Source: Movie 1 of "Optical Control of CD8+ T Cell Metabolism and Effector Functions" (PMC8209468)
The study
The authors work with activated CD8+ T cells and a light-driven proton pump targeted to the inner mitochondrial membrane (OptoMito-On, fused to GFP), and test what illuminating it does to the cells, including their migration.

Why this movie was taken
It is the control. Mouse CD8+ T cells, about day 4 after activation with anti-CD3 and anti-CD28, were transduced with retrovirus carrying GFP alone, without the pump. They were plated in a glass chamber coated with Protein A, the adhesion molecule ICAM-1 and the chemokine CXCL12, at 37°C. One panel, greyscale transmitted light (bright field or DIC, 10x objective); GFP is not displayed. The cells received pulsed illumination (500 nm in the caption; the Methods also say Texas Red filter, 630 nm, 5 s on/5 s off). The printed clock runs from 0 to 19 min 40 s. Methods state one image every 15 s; the clock and frame count suggest about 20 s. Scale bar top left, apparently 100 µm (small print).

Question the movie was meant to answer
How do control T cells without the pump move on this surface under illumination: how many migrate, how fast, how far and how straight?

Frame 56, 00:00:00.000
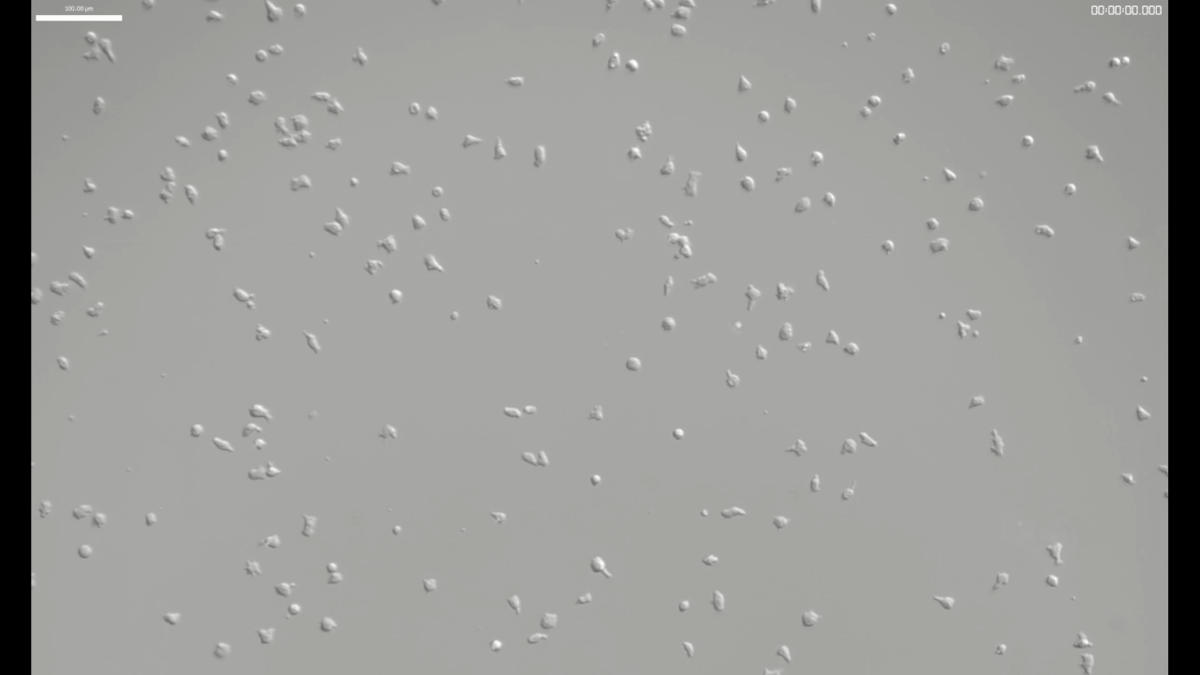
These are activated mouse CD8+ T cells on a surface built to make them crawl. On such surfaces, CXCL12 signals through CXCR4 and Gαi to promote Rac-driven actin assembly at the front and to raise the affinity of the integrin LFA-1. LFA-1 then grips ICAM-1, while myosin II contracts the rear, or uropod. In other work on lymphocytes, mitochondria gather near the uropod and supply ATP to that contraction, which is why a mitochondrial proton pump might alter migration. These cells received only GFP, so light has no pump to drive; the movie sets baseline motility and any effect of illumination itself. If the chemokine is coated evenly, it should stimulate movement without giving a shared direction.

At time zero the population is already mixed. Many cells are polarized, with a broader body tapering to a narrow tail, probably the uropod, and their axes point in many directions. Others are flattened and irregular, suggesting adhesion without a settled axis, while round, refractile cells are probably weakly attached or unpolarized. Most lie singly; a few touch, perhaps through LFA-1 binding or recent division. The smallest bodies may be dead cells or fragments. Shape hints at who is ready to migrate, but one frame cannot show speed or direction, or which cells carry GFP.

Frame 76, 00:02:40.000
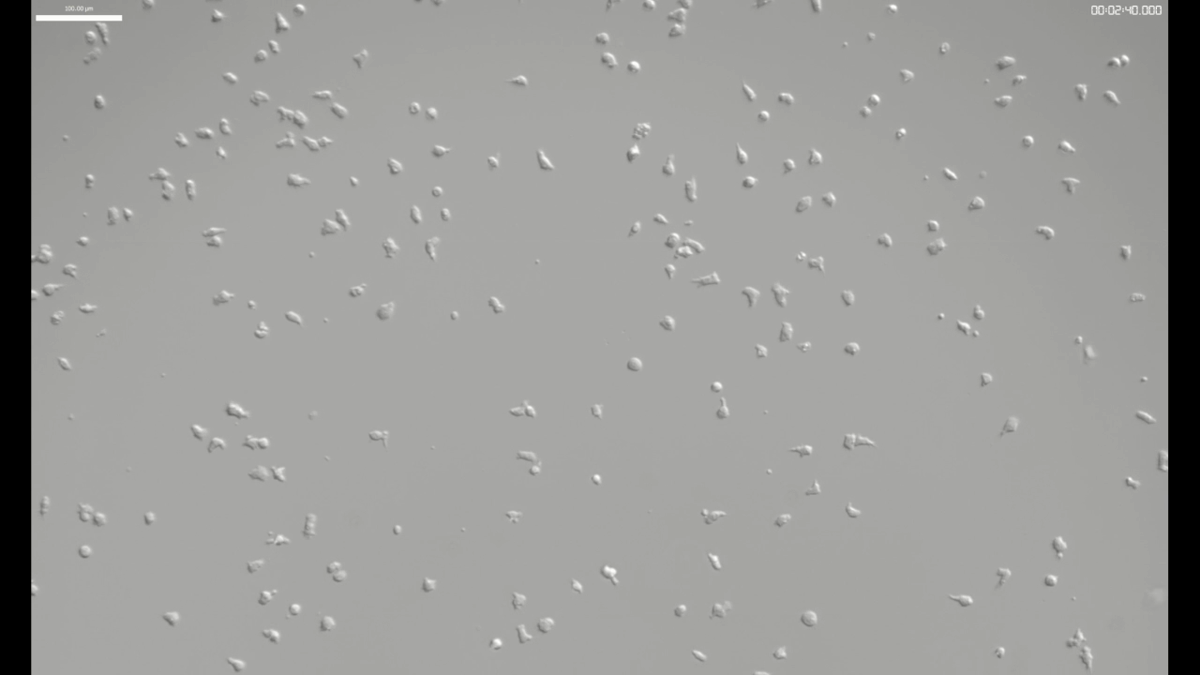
A minority of the polarized cells are now crawling, each along its own path, as expected if evenly coated CXCL12 stimulates movement without a gradient to steer it. One cell left of centre in the upper field moved steadily for about 38 µm (roughly 14 µm/min), and neighbours took other directions. Most cells barely moved: only about a fifth went further than 10 µm net. Moving and staying put probably reflect a changing balance between actin-driven protrusion, LFA-1 grip and release of the rear.

Not all displacement is crawling. A round cell near the centre travelled about 70 µm in 100 seconds while staying round, far faster than the steady crawlers, and stopped beside a polarized cell, so it was probably loose and carried by the medium. A polarized cell right of centre moved about 35 µm in the same direction during the same first 40 seconds, then slowed to about 4 µm per 20 seconds, so its early burst may be partly flow acting on a weakly held cell.

Shape and travel are partly separable. A round cell near the right edge stayed round for about 40 seconds, then spread and became T-shaped with almost no displacement, so some round cells are attached and able to polarize. Its competing protrusions probably lacked one dominant front. The illumination has clearly not halted motility, but without an unlit comparison, a subtler effect cannot be excluded.

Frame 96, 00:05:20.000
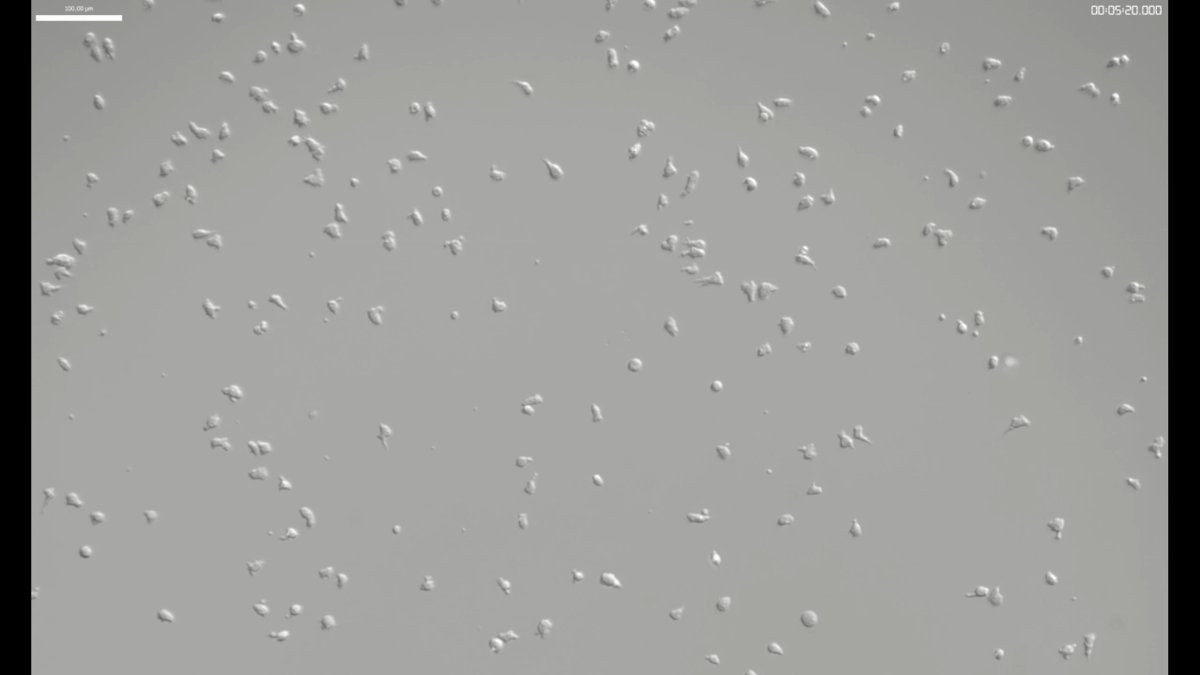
These T cells keep switching between polarized and rounded states. A round, refractile cell in the upper right elongated about halfway through the interval without travelling, while a stretched cell nearer the edge rounded up in the last minute, so roundness does not mark a fixed non-migratory class. The T-shaped cell seen earlier became more compact yet moved only a few micrometres, suggesting that reducing rival protrusions is not enough for travel.

One polarized cell crawled about 25 µm (roughly 10 µm/min) until it met a stationary round neighbour. A lower cell crept perhaps 10 µm while trailing thin tails; its front protrudes, but slow release of LFA-1 at the rear probably holds it back.

Near the right edge, a cell appeared beside a neighbour within about 20 seconds. Because defocused bodies also drift past, it probably settled from the medium, so tracking must separate landing or drifting cells from crawlers.

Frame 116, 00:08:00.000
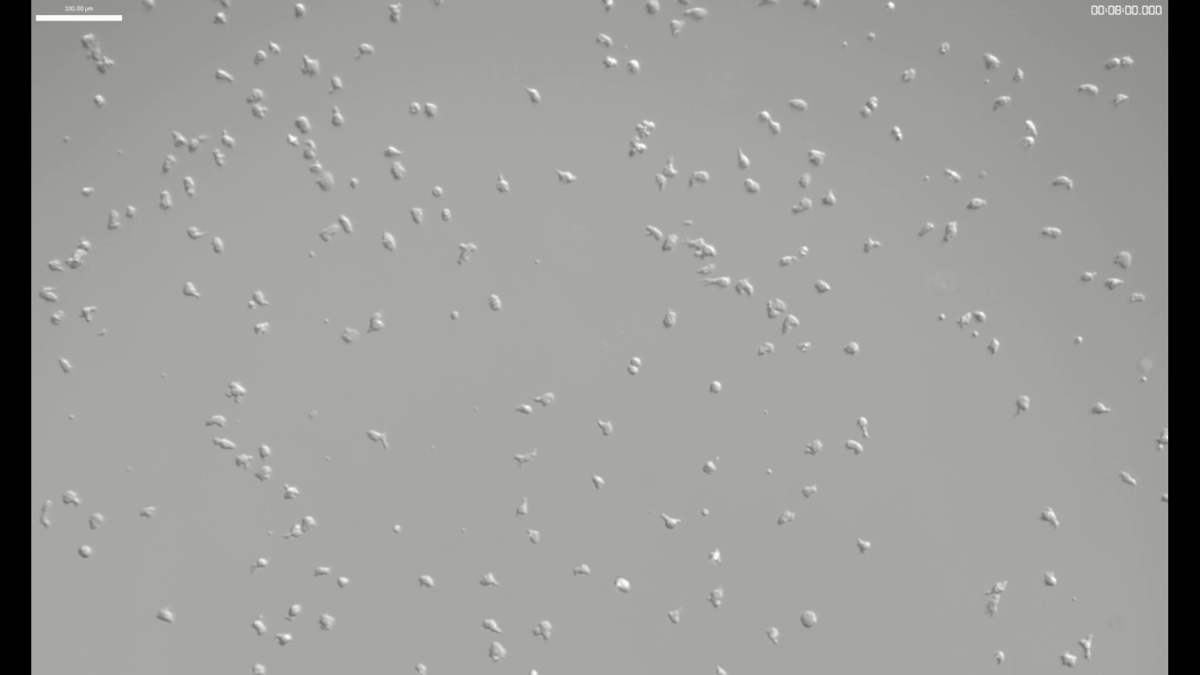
One T cell has just divided. An isolated, large round cell near the centre, still spherical at 5:20, lengthened by about 6:00, pinched at its middle by 6:20–6:40 and was two smaller round bodies by 7:00, which stayed pressed together. The furrow forming within one cell rules out a neighbour landing beside it, and probably reflects an actomyosin ring closing at cytokinesis. Proliferation is expected about four days after activation. Dividing cells round up as they reorganise actin and reduce adhesion, so some round cells here may be in mitosis, not just weakly attached or unpolarized as I first suggested.

Elsewhere, crawling continues without a shared direction. In the upper right, a polarized cell slid around its round neighbour but is still touching it at 8:00, so contact changed its path and has held it close. The cell that had trailed thin tails advanced roughly 20 µm while its tails shortened, consistent with LFA-1 release and myosin-driven retraction at the rear. Near the right edge another cell appeared beside a neighbour between 5:20 and 5:40 and had spread flat by about 7:20, as expected of a cell settling and gripping ICAM-1. Below centre, an elongated cell lost its tail, contracted into a bright, compact body and then barely moved; mitotic rounding, detachment or early death could each explain that.

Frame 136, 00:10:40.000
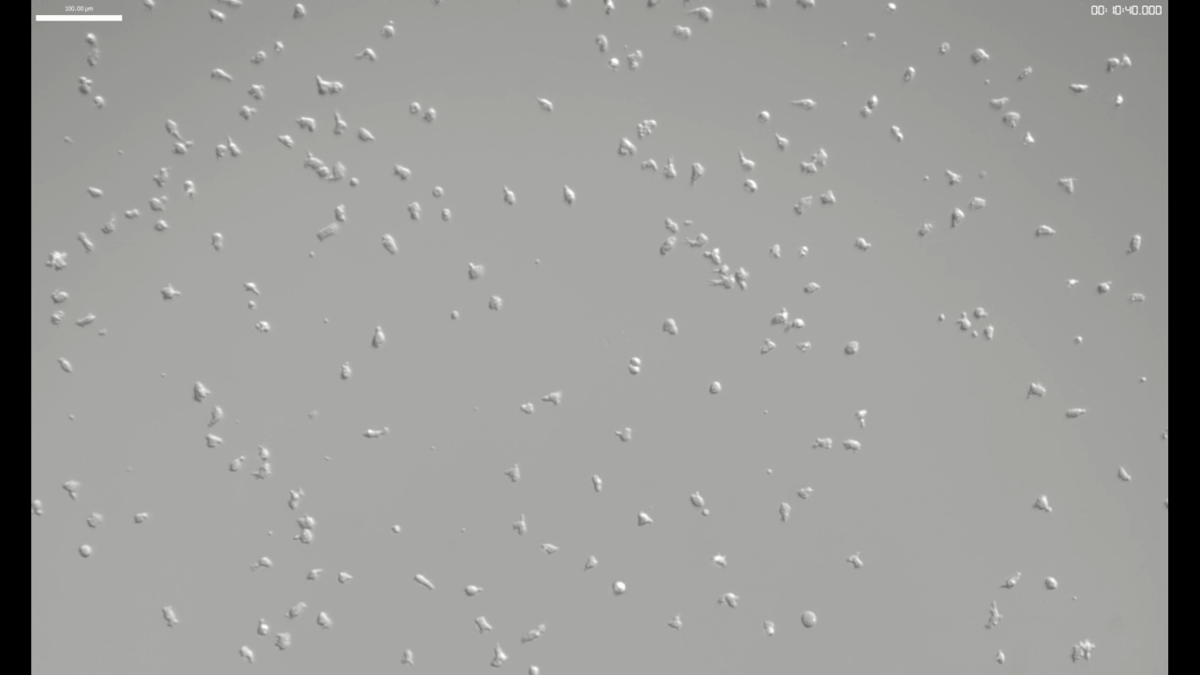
Some T cells are now settling on one front and travelling, which shows that shape is a passing state. On the left, a cell with several lobes became more compact as it crawled about 40 µm outward (roughly 15 µm/min), fastest around 9 minutes. Probably one actin-rich front outcompeted the other protrusions. To its right, a flattened, low-contrast cell covered a similar distance downward on a nearly straight, steady path while narrowing into a teardrop, as if its adhesion had shifted from broad spreading to grip and release. Their different headings still argue against a shared gradient.

Cells also change partners. Near the left edge, one cell of a touching pair left its partner, which stayed nearly in place, and joined another neighbour in a tight, lobed cluster, perhaps through LFA-1 binding ICAM-1 on activated T cells. In the upper right, the polarized cell that had slid around its round neighbour kept contact until about 10:00 and pulled free by 10:20, after about five minutes together.

The daughter pair remains round, touching and stationary, so neither has resumed crawling. The bright cell below centre is now nearly spherical and still in place, making free detachment less likely but not distinguishing mitosis from early death.

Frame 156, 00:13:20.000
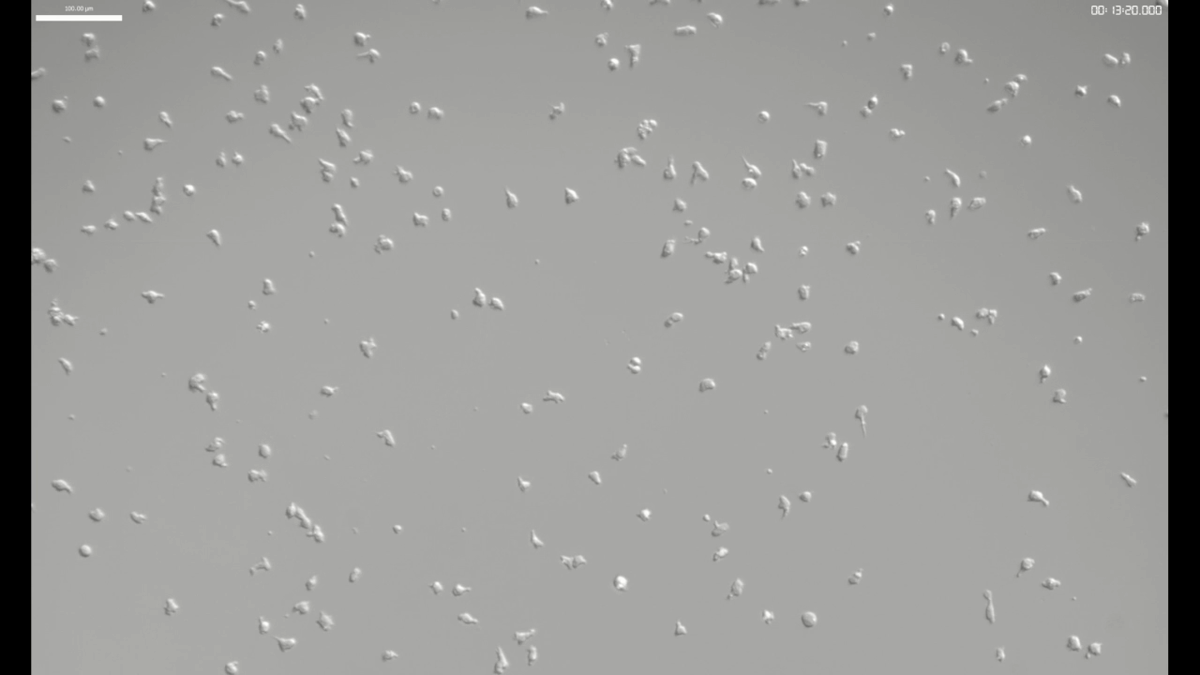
The T cells are making and breaking contacts as they crawl, so most touching looks like brief encounters rather than stable assembly. Near the left edge, the tight lobed cluster loosened and resolved into two bodies by about 12:40, weakening the idea of durable LFA-1–ICAM-1 bonding; a lobed cluster in the lower right also opened into two compact cells. Meanwhile, left of centre, one cell crawled about 30 µm (roughly 12 µm/min) to a nearly stationary neighbour and remained beside it.

Some cells pull in two directions. Right of centre, a cell drew out a long thin tail: its front gained only about 6 µm while the tail tip moved about 10 µm backward. A rear that was only stuck would have stayed put, so the tail end was probably extending or being drawn out as well as failing to release. In the upper left, a polarized cell rounded up in place around 12:20, showing that cells are still stopping as others travel.

The daughters remain together, and a small protrusion now projects where they meet, so at least one is remodelling its surface without leaving. The bright cell below centre now has an uneven outline, perhaps from blebbing, which can accompany either death or division. Headings remain mixed, and motility persists under illumination.

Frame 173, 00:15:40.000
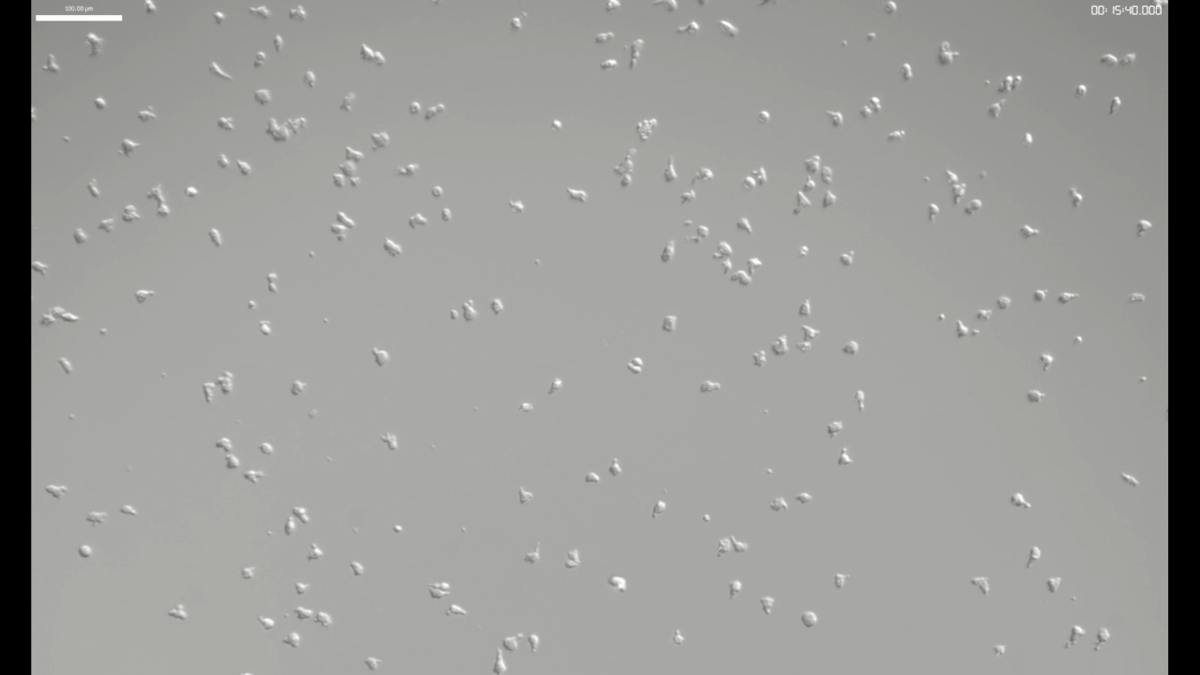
These T cells can keep moving while in contact, so touching does not necessarily stop them. On the left, two neighbours pivoted around each other and exchanged sides within about two minutes without clearly separating, probably because each protruded along a flank still held by adhesion. In the upper left, three cells drew into a dense cluster by about 14:00 while a fourth moved off, and the cluster later spread into a looser chain. Toward the right edge, a touching pair opened apart. The mixed outcomes still favour temporary adhesion over stable assembly.

The cell right of centre with the long tail has now shortened it: its tip moved forward roughly 30 µm while its front gained only about 16 µm. That supports delayed rear release, probably LFA-1 detachment followed by myosin-driven retraction.

The daughters remain paired. The bright cell below centre stretched, rounded and became lobed in place without producing two separate cells, so it remains unresolved, with blebbing or early death now somewhat more likely than division.

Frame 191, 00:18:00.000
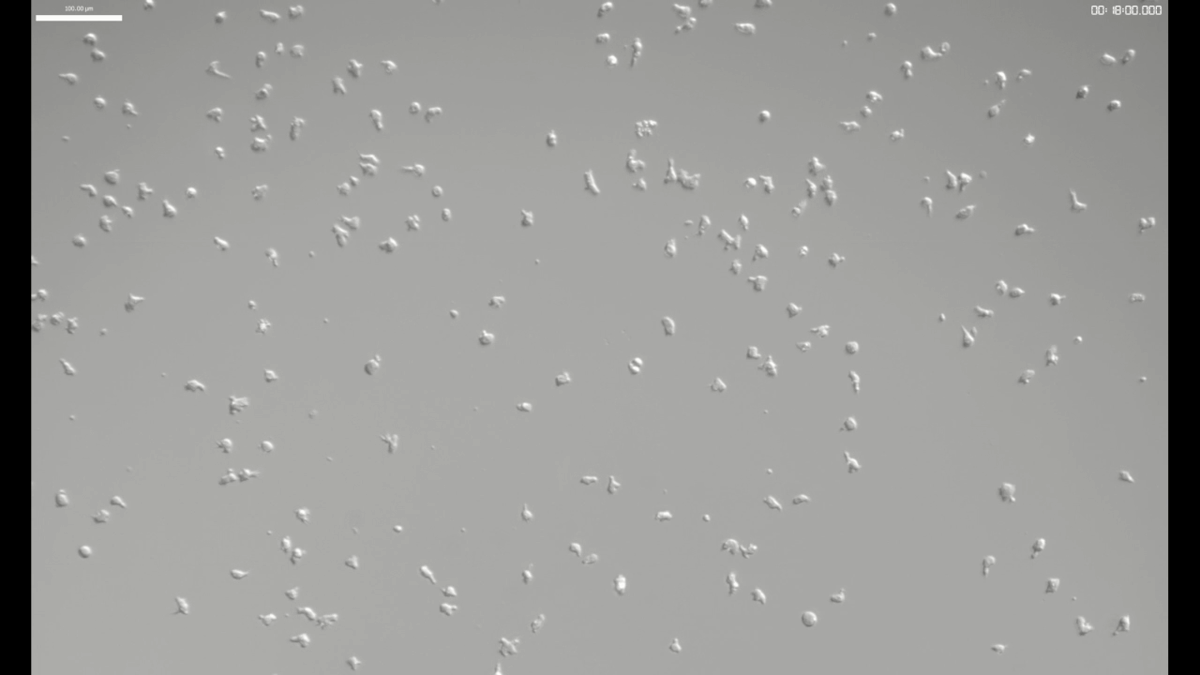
The population is now moving more than it did at the start: over two minutes a typical cell travels about 7 µm net, against about 4 µm in the first two minutes. Stronger adhesion and chemokine-driven polarization with time on the surface could explain this; light or warming cannot be excluded.

Contacts are also turning into separations, which further supports short-lived adhesion. The left-hand pair that had exchanged sides came apart by about 16:40, and the partners moved off about 17 and 30 µm until their centres lay roughly 55 µm apart. Each probably kept or rebuilt its own actin-rich front, whose pull outlasted the adhesion between them. The upper-left chain also resolved into a close pair and a lone cell.

Individual crawlers still alternate slow and fast phases. In the upper left, one cell barely moved for about 40 seconds, then crawled some 35–40 µm downward. Below it, a narrow cell moved steadily upward about 25 µm (near 11 µm/min). These opposing paths again argue against a shared gradient.

Below centre, a polarized cell became briefly compact and refractile, then elongated again, so such rounding can reverse within about two minutes. The longer-lasting bright cell nearby remains in place, now elongated but unresolved, and the daughters stay paired.

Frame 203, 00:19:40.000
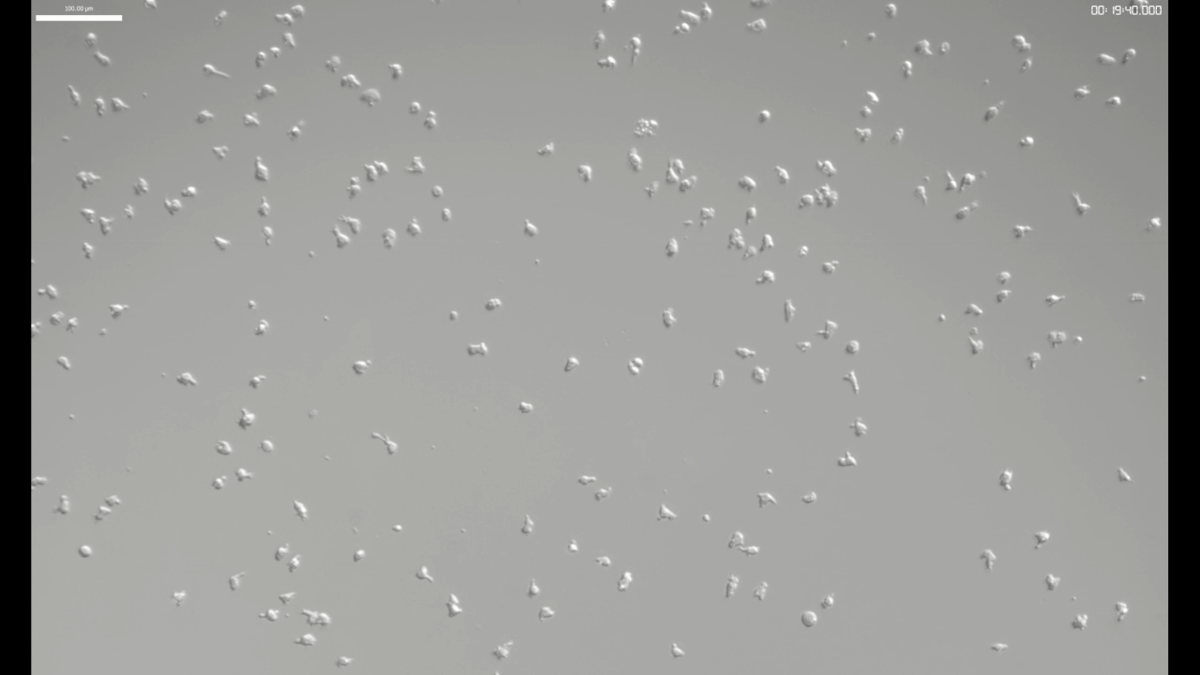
The T cells are still crawling, stalling and rearranging at the end, so nearly 20 minutes of pulsed light has caused no general arrest in cells without the pump; their movement has instead become greater since the start. In the upper left, one cell moved steadily upward about 25 µm (roughly 15 µm/min), while a nearby cell travelled nearly 30 µm downward, again showing local fronts rather than a common heading.

Contacts remain changeable. To the right, two cells met, pivoted from side by side to one above the other, and began to part. Right of centre, several cells gathered into a denser cluster whose lifetime we cannot see.

Polarization alone still does not ensure travel: a lobed cell left of centre stretched into a two-ended form almost in place, probably because opposing ends stayed attached. The daughters remain paired more than 12 minutes after cleavage, and the bright cell below centre remains unresolved. The baseline is therefore intermittent, variable crawling that rises with time; an unlit control is needed to tell any light effect from settling in.

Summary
Activated CD8+ T cells crawl on ICAM-1 and CXCL12. From other work, chemokine signalling drives actin protrusion at the front and strengthens LFA-1 grip, while myosin II helps retract the rear. At 0:00 polarized, spread and round cells were already mixed. By 2:40 a minority were crawling on separate headings, as expected without a shared gradient, while most barely moved. Movement then rose: median net travel per two minutes went from about 4 µm at the start to about 7 µm by 16:00–18:00.

Shape proved changeable: round cells elongated and stretched cells rounded by 5:20, and a lobed cell became compact as it travelled by 10:40. One cell right of centre drew out a long tail by 13:20, partly backward, and retracted it by 15:40, probably as LFA-1 released and myosin contracted. Contacts were often temporary: a cell met at 5:20 parted by 10:20, and a left-hand pair exchanged sides by 15:40 and parted by about 16:40. One large round cell divided, with a visible furrow at 6:20–6:40. Small bodies that stayed fixed to within about 1.5 µm argue against stage drift.

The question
Largely answered, for cells that could be followed by automated tracking. Over 160 seconds about 22% of about 150 cells moved more than 10 µm net in 0:00–2:40, and about 39% in 10:40–13:20. Of 119 cells followed for 15 minutes or more, about half strayed more than 20 µm from their starting point. Cells that moved more than 15 µm in an interval averaged about 8 µm/min; the fastest steady crawlers reached about 14–17 µm/min, near the 13 µm/min reported for activated T cells with CXCL12 (PMC2845813). Paths were nearly straight over two to three minutes, but whole-track straightness of the movers was only about 0.65, and headings showed no common direction. Fast or touching cells were often lost by tracking, so these fractions are approximate. Drifting, landing and dividing cells must be excluded: one round cell was carried about 70 µm. Light did not stop movement, but without an unlit control a subtler effect remains possible.

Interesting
First, control cells sped up: net travel roughly doubled while fixed bodies stayed still. Continued settling, adhesion and polarization are likely; light or warming could contribute. I am confident of the rise, not of its cause. Any effect of the pump should be compared with this rising baseline at matched times, and an unlit, pump-free control would separate the causes.

Second, the daughters stayed paired and in place from 7:00 to 19:40. Division may temporarily remove cells from the migrating pool. I am confident of division, less so of its effect on motility. Imaging DNA and actin, with longer tracking of sisters, would test this.

Third, polarization did not guarantee travel: a cell left of centre became two-ended almost in place by 19:40, and the long-tailed cell's ends moved apart before its rear was retracted. Competition between ends and slow rear release may both limit speed. I am confident of the shapes, moderately of the mechanism. LFA-1 and F-actin imaging, with partial LFA-1 blockade or myosin inhibition, could separate these causes.

